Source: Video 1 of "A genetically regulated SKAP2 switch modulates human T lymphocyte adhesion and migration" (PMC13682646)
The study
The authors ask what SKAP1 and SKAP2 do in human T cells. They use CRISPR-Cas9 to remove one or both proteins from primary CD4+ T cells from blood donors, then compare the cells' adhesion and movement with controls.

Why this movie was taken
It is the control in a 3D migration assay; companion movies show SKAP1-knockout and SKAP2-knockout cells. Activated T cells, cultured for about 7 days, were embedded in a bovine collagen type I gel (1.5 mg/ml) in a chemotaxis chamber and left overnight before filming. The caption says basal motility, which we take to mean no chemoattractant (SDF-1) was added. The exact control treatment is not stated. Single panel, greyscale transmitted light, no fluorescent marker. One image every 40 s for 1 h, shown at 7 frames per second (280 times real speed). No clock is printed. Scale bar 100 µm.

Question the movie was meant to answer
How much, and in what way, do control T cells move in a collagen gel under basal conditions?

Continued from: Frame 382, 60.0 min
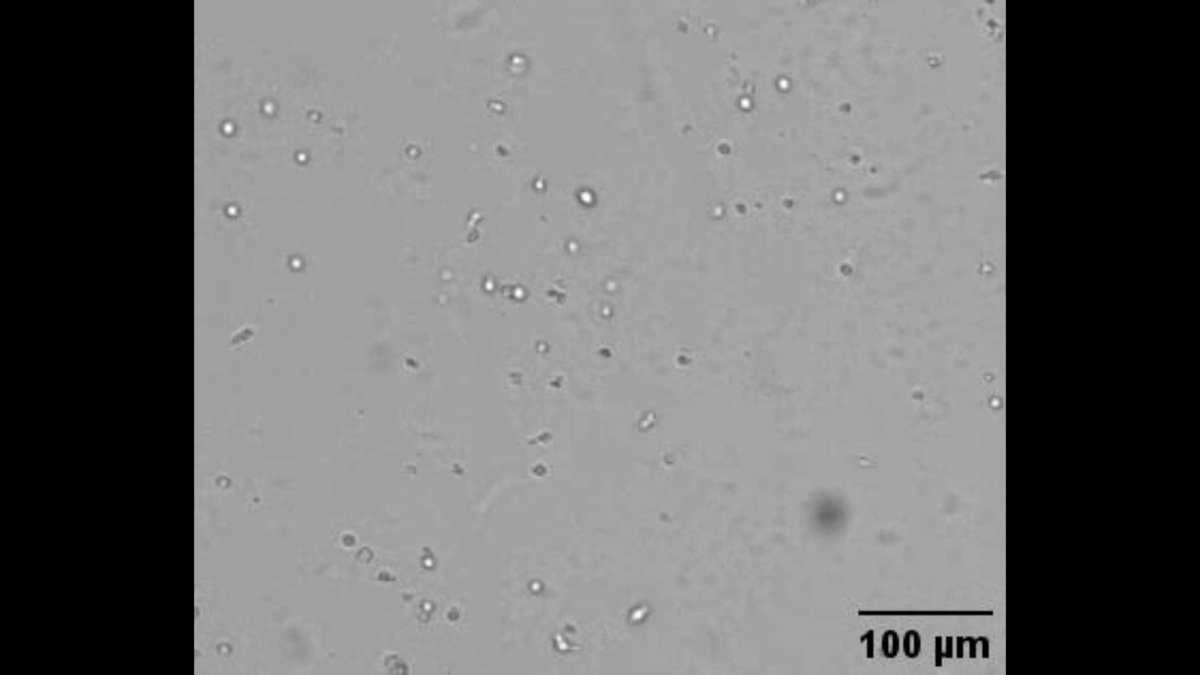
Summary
Activated T cells move through collagen in an amoeboid way: actin probably pushes the front into gaps while myosin II pulls in the rear. A minority crawled at any moment from 0 to 60 min, while many neighbours stayed in place, so the gel did not carry them. The motile pool turned over partly: round cells polarised and left (8.5–10.1, 25.7–27.7 min), while others rounded up and stopped (23.0, 31.0 min). Yet several of the same cells kept crawling. One covered a path of about 340 µm in 33 min for a net 145 µm; another crossed about 170 µm of the left half, pausing round for a minute or two at 30–31 min. Crawlers alternated between compact, forked and stretched shapes, apparently resolving competing fronts, and changed direction through rounding, by swinging their axis, or by outright reversal (47–49.9, 57.3–60.0 min). Stationary neighbours delayed crawlers but rarely stopped them for good (37.5–38.4, 42.5–49.9 min), and one pair parted after about nine minutes together (8.8–17.6 min).

Roundness, darkness and brightness did not reliably mark resting or dead cells. A two-lobed bright cell left of centre (11.0–15.6 min) closed again without dividing.

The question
The movie answers largely. Control T cells show intermittent, undirected motility: individual bouts typically run at about 8–13 µm/min, occasionally about 16, and carry cells some 10–45 µm between notes. Roughly a fifth of the distinct bodies had left their place after any 2.7 min, with no slowing over the hour, and moves longer than 10 µm showed no common direction. Bouts lasted from a minute or two to more than half an hour. Reversals at 49.9 and 60.0 min show why net displacement understates movement.

Speeds come from cells that visibly moved, so they overstate the population average. The motile fraction is approximate, because faint or touching cells drop in and out of detection and some bodies may be fragments. Movement in depth is missed and viability is unknown. One control cannot show what SKAP1 or SKAP2 contributes.

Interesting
1. *Reversible rest.* Cells known to crawl parked as round cells and started again: a central cell after more than 20 min (about 19–43 min), one near the lower edge after about 16 min (23–40 min), and the former dumbbell cell after 8–9 min (about 36–46 min). A bright cell in the lower half stayed round from the start and first bent at about 37.8 min, minutes after a crawler had paused beside it. Some "non-motile" cells are therefore in a reversible pause. Confident of the switch, not its cause; the contact may be chance. Test: longer tracking with viability and F-actin reporters, and restart rates with and without contact.

2. *Rounding as a polarity reset.* Cells often re-extended along a new axis after compacting, perhaps because losing one front frees actin machinery for another. Moderately confident, since turns without rounding also occurred. Test: image actin and myosin II faster, in 3D, and compare turning angles with and without rounding; inhibit Rho kinase (ROCK).

3. *A persistent streak used by cells.* A faint streak in the lower half is present at 0.0 and 60.0 min. One cell moved along it at 8.5–12 min, another left past its lower end at 37.8 min, and a third lay at it and left by its upper end (45.2–60.0 min). It could be a collagen bundle guiding movement. Low to moderate confidence, because its visibility varied with cells and focus. Test: collagen reflection imaging, comparing track and fibre alignment.

